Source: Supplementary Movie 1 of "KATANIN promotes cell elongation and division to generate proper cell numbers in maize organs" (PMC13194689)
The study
The authors work with maize plants carrying mutations in the two genes for the KATANIN p60 subunit (dcd3a and dcd3b), and film microtubules in living leaf cells to test what the protein does in growth and division.

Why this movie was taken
It is the reference case for symmetric divisions in the leaf epidermis, near the ligule of a 4-week-old plant. The text cites it for wild-type-like controls (dcd3a-2/+ dcd3b-1/+); the movie's own description gives no genotype. The cell was chosen because it has a normal preprophase band (PPB), a microtubule band that marks the future division site before mitosis. Green is microtubules (CFP-TUBULIN); magenta is TAN1-YFP, whose signal at the cell cortex the authors use as a proxy for the former PPB location. Single panel, 14 frames, 10 min apart, clock (h:min:s) from 00:00:00 to 02:10:00. Scale bar 5 µm.

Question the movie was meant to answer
In a cell that starts with a normal PPB, how do the microtubules and TAN1 change over time, and where does the cell divide relative to the band?

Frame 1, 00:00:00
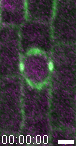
This is a maize leaf epidermal cell preparing to divide symmetrically. Plant cells cannot pinch in two: they build a new wall from the inside outward and must steer it to a chosen place on the cortex. A preprophase band (PPB) of microtubules encircles the cell there before mitosis, then disassembles. In other work, proteins such as TAN1 stay at that cortical site and help guide the phragmoplast, the microtubule array that builds the cell plate. KATANIN cuts microtubules, which helps cells reorganize and align their arrays. This reference cell tests how faithfully division follows a normal band.

The cell is now in late preprophase or prophase. Its PPB is narrow and compact, seen in optical section as two intense CFP-TUBULIN spots facing each other on the side walls, level with the middle of the nucleus. Microtubules also coat the nuclear surface, thickest as caps on the two sides facing the cell ends, so a bipolar prophase spindle is probably forming with its axis perpendicular to the band. The tubulin-poor interior indicates that the nuclear envelope is still intact. The rest of this cell's side cortex carries little tubulin, consistent with microtubules being concentrated into the band. TAN1-YFP is already at the band on both sides, about equally, although the intense tubulin signal masks it in the merged image. The bright polar caps show only weak YFP, so TAN1 is concentrated at the division site and not simply wherever microtubules are dense.

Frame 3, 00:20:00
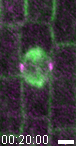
The cell has broken down its nuclear envelope and entered prometaphase, losing its PPB within the same 10 minutes while TAN1 stays behind to mark the site. At 00:10 the nucleus still excluded tubulin and the band was intact, and TAN1-YFP at the band had risen by roughly half since 00:00, so the cell was still loading TAN1 onto the site before the microtubules left. By 00:20 CFP-TUBULIN is gone from both band positions, yet TAN1 remains as two compact cortical patches at the same level, now about twice as strong as at the start. Keeping TAN1 there therefore does not require the dense band.

The polar caps have meanwhile thickened and sent microtubules into the former nuclear space, building a bipolar spindle along the cell's long axis, roughly perpendicular to the marked plane. The tubulin-poor gaps in its middle are probably unlabelled chromosomes. Mitotic kinase activity probably drives both changes, and tubulin released from the band may feed the spindle, though neither is tested here.

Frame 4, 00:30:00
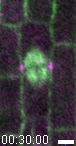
The cell is consolidating its spindle, probably passing from prometaphase toward metaphase. The two polar caps have given way to a barrel of thicker microtubule bundles running mostly pole to pole, and the spindle has become slightly shorter and more compact. The large tubulin-poor centre has shrunk to a narrow, irregular gap across the middle, at about the level of the TAN1 patches. Kinetochore fibres are probably capturing chromosomes and gathering them toward the equator. Chromosomes are unlabelled, however, so full alignment cannot be confirmed. The broad poles fit a plant spindle, which focuses its microtubules without centrosomes.

TAN1-YFP stays in two compact patches at the same cortical positions, with no CFP-TUBULIN band reforming there. A weaker YFP signal also covers the spindle, stronger than over prophase caps of similar tubulin brightness, so some TAN1 is probably among the spindle microtubules. The cortical mark is therefore stable while the spindle reorganizes beside it. The spindle's midplane and the marked site roughly coincide, so a phragmoplast forming between the daughter chromosome sets should start close to its target plane.

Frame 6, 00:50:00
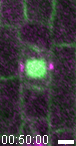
The cell has separated its chromosomes and is turning its spindle into an early phragmoplast, the array that will build the cell plate. At 00:40 it was still in metaphase: the spindle had tapered toward its poles and tilted by about 20°, with a tubulin-poor gap across its middle where chromosomes were probably aligned. By 00:50 that gap has filled with a short, dense block of CFP-TUBULIN, so anaphase fell within this 10-minute interval. The tubulin-poor zones on either side of the block probably hold the daughter chromosome sets, with faint arcs beyond them likely remnants of the spindle poles or microtubules around the reforming nuclei.

Leftover midzone microtubules and new nucleation probably both build the phragmoplast. It lies between the TAN1 patches, roughly level with them and no longer visibly tilted, but has not reached the side walls. Its starting position therefore already matches the former PPB plane before any contact with the cortex, although guidance during expansion remains to be seen. TAN1-YFP also covers the block itself, in a narrower zone around its midplane; TAN1 near the phragmoplast midline has been reported before in maize (PMC11234383). TAN1 is therefore in the building machinery as well as at the cortical target.

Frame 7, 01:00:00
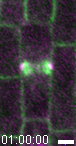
The cell's phragmoplast has opened from a solid disk into a ring and reached the cortex at the TAN1 mark on both sides. In this optical section, the single dense block of CFP-TUBULIN is now two clusters against opposite side walls, with only faint tubulin left between them. Each outer edge advanced roughly 1.5–2 µm in 10 minutes. Microtubules are probably nucleating at the leading edge while those behind disassemble where the cell plate has formed, so tubulin can be reused. The plate is unlabelled, so its presence in the cleared centre is inferred.

TAN1-YFP has not moved, and it now overlaps the outer edges of both clusters. The phragmoplast therefore met the former PPB site on both sides at about the same time. Because it started level with that site, this path needed little visible correction and cannot show how strongly TAN1 steers it. The faint polar arcs have also gone, consistent with clearance of spindle remnants.

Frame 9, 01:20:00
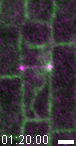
The cell is finishing cytokinesis at the former PPB site, and its daughters are starting to rebuild interphase microtubules. By 01:10 the phragmoplast had shrunk to two small CFP-TUBULIN clusters largely overlapping TAN1, with almost nothing between them. By 01:20 one side has lost its cluster and keeps only a TAN1 spot, while the other retains a little tubulin. Disassembly is therefore slightly uneven around the ring, probably following local completion of plate attachment, although neither plate nor membrane fusion is labelled.

A faint TAN1-YFP line now joins the two patches straight across the cell. It may be TAN1 on the new cell plate, or the cortical TAN1 ring seen at a slightly different focal depth.

Microtubules have reappeared in both daughters, as a bundle across the upper one and a bent strand in the lower one that was already faint at 01:10. They probably run around the reforming nuclei or through cytoplasmic strands, using tubulin the phragmoplast released.

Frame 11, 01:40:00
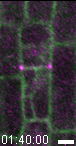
The two daughter cells have finished dismantling the phragmoplast and are now laying microtubules along the boundary between them. By 01:30 the last CFP-TUBULIN cluster had gone from the side that lagged, leaving both TAN1 patches free of it. At 01:40 a tubulin line runs almost straight from one patch toward the other, much like the lines along older cross walls but weaker on the side where the phragmoplast cleared last. It is probably new cortical microtubules of one or both daughters lining the fresh wall, since the phragmoplast had already cleared this region. The wall itself is unlabelled, but this line is the clearest evidence yet that division followed the former PPB plane.

TAN1 therefore outlasts the phragmoplast at the cortex by at least 10 minutes. The faint TAN1 line across the cell also persists: it is weaker at 01:30 but clear again at 01:40, beneath the new tubulin line. It could be TAN1 left along the new plate or the cortical ring seen out of focus. YFP patches have also gathered in the upper daughter from 01:30 and, more weakly, in the lower one; these are probably reforming nuclei or nucleoli, since TAN1-YFP sometimes labels the nucleolus in maize (PMC11234383). The upper daughter's microtubule bundle has dispersed, while the lower strand persists faintly.

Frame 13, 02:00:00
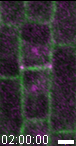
The daughter cells are settling into interphase, building up microtubules along their shared boundary while TAN1 begins to fade from the division site. The CFP-TUBULIN line strengthens by 01:50 and then holds, so at 02:00 it is brighter than the line along either older end wall of the pair. Both daughters are probably nucleating cortical microtubules along the new wall, two layers too close together to resolve. The lower daughter's strand has faded sharply by 01:50 and remains only as a faint thread at 02:00, so its tubulin may be joining the cortex.

The cortical TAN1 patches stay in place but are clearly dimmer by 02:00, at least 30 minutes after the phragmoplast cleared, and a weak TAN1 line still runs between them. Meanwhile, TAN1-YFP forms a compact spot in the upper daughter and, by 02:00, a similar one in the lower. Their compactness favours nucleoli over whole nuclei. Because these spots strengthen as the cortical ones fade, bleaching alone is an unlikely explanation; local loss or degradation of TAN1 is more likely, but whether it moves from cortex to nucleus is untested.

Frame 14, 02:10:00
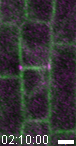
The daughter cells keep their new boundary at the former PPB site, while TAN1 continues to fade from the cortex. The CFP-TUBULIN line between them is about as bright as before through most of its length but weakens toward one side wall, so its build-up has levelled off; a slight focal shift could explain the weaker end.

TAN1-YFP still marks both ends of the boundary, with a weak line between them and one patch now stretched along the side wall. Both patches have lost signal again and hold a little over half of what they had at 01:40, while the background YFP has changed little, so the mark is probably being dismantled slowly now that the partition is in place. It has nevertheless outlasted the PPB by at least 110 minutes and the phragmoplast by about 40. The upper daughter's compact TAN1 spot is gone, and the lower one has only a weak spot nearer the side wall, with faint tubulin strands beside it. Nuclear movement or focal drift could explain this as well as loss of TAN1.

In this one cell, then, the division plane matched the band, with TAN1 bridging the period between PPB loss and new wall placement; the movie shows that correspondence, not that TAN1 caused it.

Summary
This maize epidermal cell marked its division site before mitosis and built its partition there about an hour later. At 00:00 CFP-TUBULIN was concentrated in a narrow PPB and in polar caps on the nucleus. TAN1-YFP was already at the band, roughly doubled by 00:20, and remained at the cortex when the band vanished between 00:10 and 00:20. The caps became a bipolar spindle (00:20–00:40), and anaphase fell between 00:40 and 00:50. An early phragmoplast then formed between the TAN1 patches, with weaker TAN1-YFP over the spindle and around the phragmoplast midplane. By 01:00 it had opened into two clusters touching both patches, probably a ring that keeps nucleating microtubules at its edge and losing them behind. It had gone by 01:30, and from 01:40 a tubulin line, probably the daughters' new cortical microtubules, spanned the cell between the patches. Tubulin along the side walls also became more continuous than in prophase, consistent with interphase arrays recovering. The same tubulin pool probably served band, spindle, phragmoplast and cortex in turn, while cortical TAN1 kept the position through these changes and began to fade only near the end.

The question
The movie answers this clearly for one cell. Microtubules pass from PPB to spindle to phragmoplast to cortical arrays, while TAN1 joins the band before it disassembles and stays at both sites through 02:10, fading to a little over half between 01:40 and 02:10. The cell divides at the band: the boundary at 01:40–02:10 meets the side walls within roughly 0.5 µm of the PPB spots at 00:00. The key frames are 00:00 (band with TAN1), 00:10–00:30 (TAN1 rises and stays), 01:00 (phragmoplast contact) and 01:40 (new boundary). The wall is unlabelled, and only one optical plane is shown. The movie gives no genotype and no comparison, so it cannot show what TAN1 or KATANIN contributes.

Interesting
TAN1 keeps loading onto an already compact band and then outlives it. It was present at 00:00 at about half its 00:20 level, rose through the interval in which the band was lost, and was still visible 40 minutes after phragmoplast loss. The band may recruit TAN1, which then becomes independently anchored. I am confident of the timing, not the mechanism. Depolymerizing microtubules before or after 00:10, with photobleaching recovery of TAN1, would test this.

A faint TAN1 line crosses the cell from 01:20 to 02:10, before and beneath the new tubulin line. It may be TAN1 left on the new plate by the phragmoplast, or the cortical ring out of focus. The line is real; its identity is a guess. A z-stack with a membrane or plate marker would decide.

The spindle tilted by about 20° at 00:40, yet the phragmoplast was level by 00:50, before touching the cortex. Cytoplasmic microtubules may correct orientation early, but drift or viewing angle could mimic this; confidence is low. Faster 3D imaging, with and without TAN1, would help.

The PPB and new boundary lie about 3 µm from a neighbour's cross wall, which was present from the start. Plant cells commonly avoid four-way junctions, so the PPB may have been placed away from it. The offset is clear, but avoidance is a guess. Measuring offsets across many cells against random placement would test it.

